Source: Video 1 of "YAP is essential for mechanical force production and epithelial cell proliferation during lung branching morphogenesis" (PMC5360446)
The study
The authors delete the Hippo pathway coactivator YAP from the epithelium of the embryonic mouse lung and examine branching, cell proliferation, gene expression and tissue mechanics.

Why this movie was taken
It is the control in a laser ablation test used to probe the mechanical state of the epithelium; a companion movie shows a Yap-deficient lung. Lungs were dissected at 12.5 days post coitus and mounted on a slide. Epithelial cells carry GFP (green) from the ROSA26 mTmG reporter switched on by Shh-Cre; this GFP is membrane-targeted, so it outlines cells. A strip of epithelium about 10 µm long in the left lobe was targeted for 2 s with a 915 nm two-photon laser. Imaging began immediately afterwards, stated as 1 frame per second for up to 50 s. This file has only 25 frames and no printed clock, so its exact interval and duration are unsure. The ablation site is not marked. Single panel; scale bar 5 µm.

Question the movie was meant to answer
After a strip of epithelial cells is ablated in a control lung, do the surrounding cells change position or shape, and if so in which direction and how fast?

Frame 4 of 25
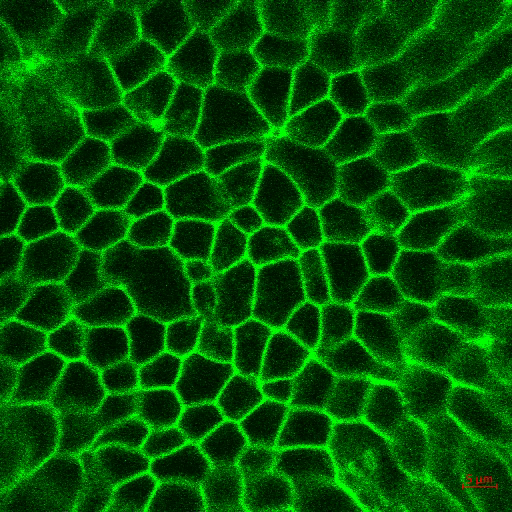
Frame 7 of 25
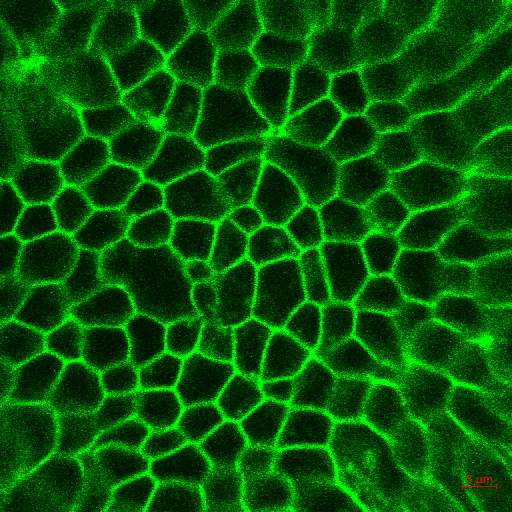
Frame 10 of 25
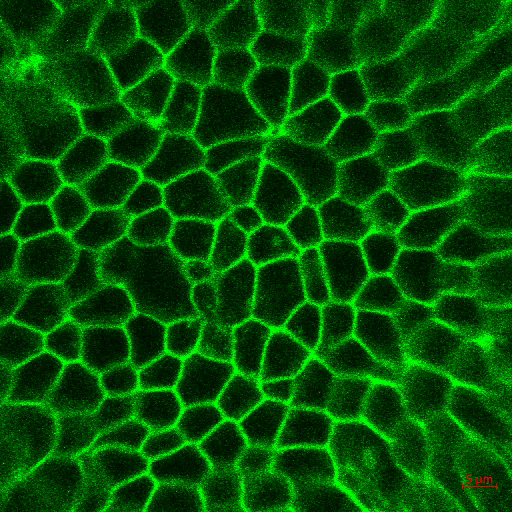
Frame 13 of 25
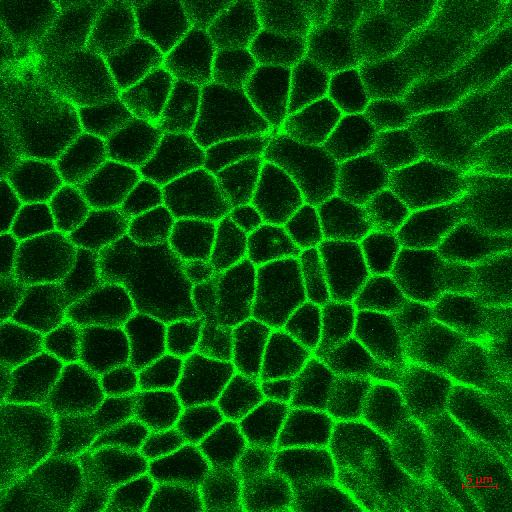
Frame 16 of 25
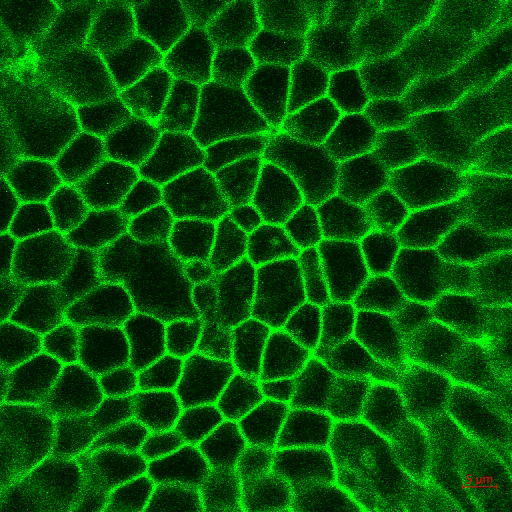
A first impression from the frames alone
Cells bordering the ragged row change from angular to rounded and bulge toward it. Seen: the four-sided cell starts with straight sides and sharp corners, and by frames 18-25 has a thick, convex border toward the large profile and the small round profile. That round profile looks flattened and then indistinct. At the other end of the row, a cell border also seems to become more curved, less certainly. Established: a polygonal cell rounds when neighbours stop pulling on its vertices or lose pressure. Inference: neighbours rounding where the row fades would suggest the row is the ablated strip, and that the local response is bulging into lost cells rather than retraction. This would change the sign of the response assigned to the control.

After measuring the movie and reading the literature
Walls beside a laser wound bow toward it
In one recording of an embryonic mouse lung, 11 of 12 measured cell walls facing a laser wound or the fading cells beside it curved further toward the damage, while the wound itself kept widening; the cause is untested.

Missing first: no depth stack, damage dye, second wound or mutant movie could be examined. What follows describes one wound in one plane, and its cause is inferred.

The first reader saw cells at both ends of a ragged row become rounded and bulge toward it. The change in the walls is real. The four-sided cell's wall against the small round profile turns from concave to slightly convex, its wall against the large profile turns from nearly straight to clearly convex, and the wall at the other end of the row reverses weakly. Of 12 measurable walls facing the row or large profile, 11 bow further toward it, by two methods, and 9 exceed noise. Walls one ring further out show no direction, 12 of 22.

The claim must stay narrow. Only 7 of 12 walls end clearly convex; others become merely less concave or flat, and each method has one exception. Whole cells do not generally round: circularity is unchanged beside the row and falls around the large profile.

Part of the interpretation fails. Fig 7J draws the laser across cells that become the large profile, and the row already exists beyond the bar's end. The large profile is the wound; the row is a bystander. Nor does the response reverse: the wound profile enlarges from 99 to 127 µm² and cells on its left move away, although some of that motion may be drift or depth change.

The likeliest explanation is ordinary mechanics: where a wall is destroyed or weakened, intact neighbours lose the pull on their corners and internal pressure bows the wall outward. Row walls fade by up to 45% while some nearby walls keep their brightness, which is compatible with leaking bystanders but does not show it; one such wall was faint before ablation.

Depth change is the main rival. Two cells on the left grow by more than half, and one wall facing neither row nor wound also bows. Fading walls elsewhere do not bow more, and the effect survives removing the poorly tracked cells, but the local comparison is only modest, p about 0.02.

The paper reports recoil and later covering of the gap and plots only velocity; the related supplement is blots. Fading borders and rounding near laser wounds are known in fly epithelium on longer times. What remains is a small new case of known behaviour, without replicate.

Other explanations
1) Depth or focus change (about 30%, may contribute). For: bright spots appear inside cells; cells 86 and 96 grow by more than half; displacement is largely affine (R2 0.65 and 0.79), so part of the apparent recoil may be drift; border 86/96, facing neither row nor wound, also bows (0.17). Against: elsewhere fading does not predict bowing (31 faded borders, median 0.047 versus 0.043; 0.112 at row and wound, p=0.003), and the adjoining ring has no direction (12 of 22). Ring borders between two wound neighbours changed by 0.118 by ridge (n=5), not far below 0.148, so a local tilt is not excluded.
2) Row cells are leaking or dying collateral cells (about 40%, nested inside the main explanation). For: row borders fade selectively. Against: the right wall of 84 was already faint before ablation; area of 75 does not fall; no dye.
3) Active closure or protrusion (about 10%). For: authors report gradual covering. Against: wound area still rises.
4) Segmentation or noise (under 5% for the whole pattern): ridge tracing agrees on 11 of 12, though 63/82 and 94/82 disagree in sign between methods.

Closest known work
Nearest opened: PMC13597085 (passages read). Laser wounds in fly pupal epithelium: borders near the wound break down, cells fuse, and the resulting syncytium rounds. Same: fading borders and rounding near a laser wound. Differs: fly, minutes to an hour, fusion shown by cytoplasm mixing, the fused cell rounds rather than its neighbours. Left as new: border bowing toward a wound and a bystander row in embryonic mouse lung during a short recording, in one movie.
PMC5360446 (source, opened): same movie; recoil and later covering, no curvature in passages read.
PMC6787039 (passages read): relates border curvature to pressure by Young-Laplace; supports the physical reading only.
PMC5602105 (passages read): cochlear supporting cells extend basolateral protrusions to lesions, days later.
PMC6424563: abstract only, not opened; ablation recoil in frog epithelium.

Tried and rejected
Row as the ablated strip: contradicted by Fig 7J. Inward collapse of the wound: area rises. General cell rounding: not found around the row (-0.008 versus -0.007 far), and cells round the wound fall by 0.051. Fading as the cause of apparent bowing elsewhere: no correlation, rho -0.03. A directed effect reaching the next ring: none, 12 of 22. Uniform bleaching: comparison borders keep intensity. My earlier 7-border row test mixed in borders between row and wound; it is replaced by the 5 outside borders. One script failed on a syntax error. Ten searches found no report of this in ablated embryonic lung, but were mostly off-target.

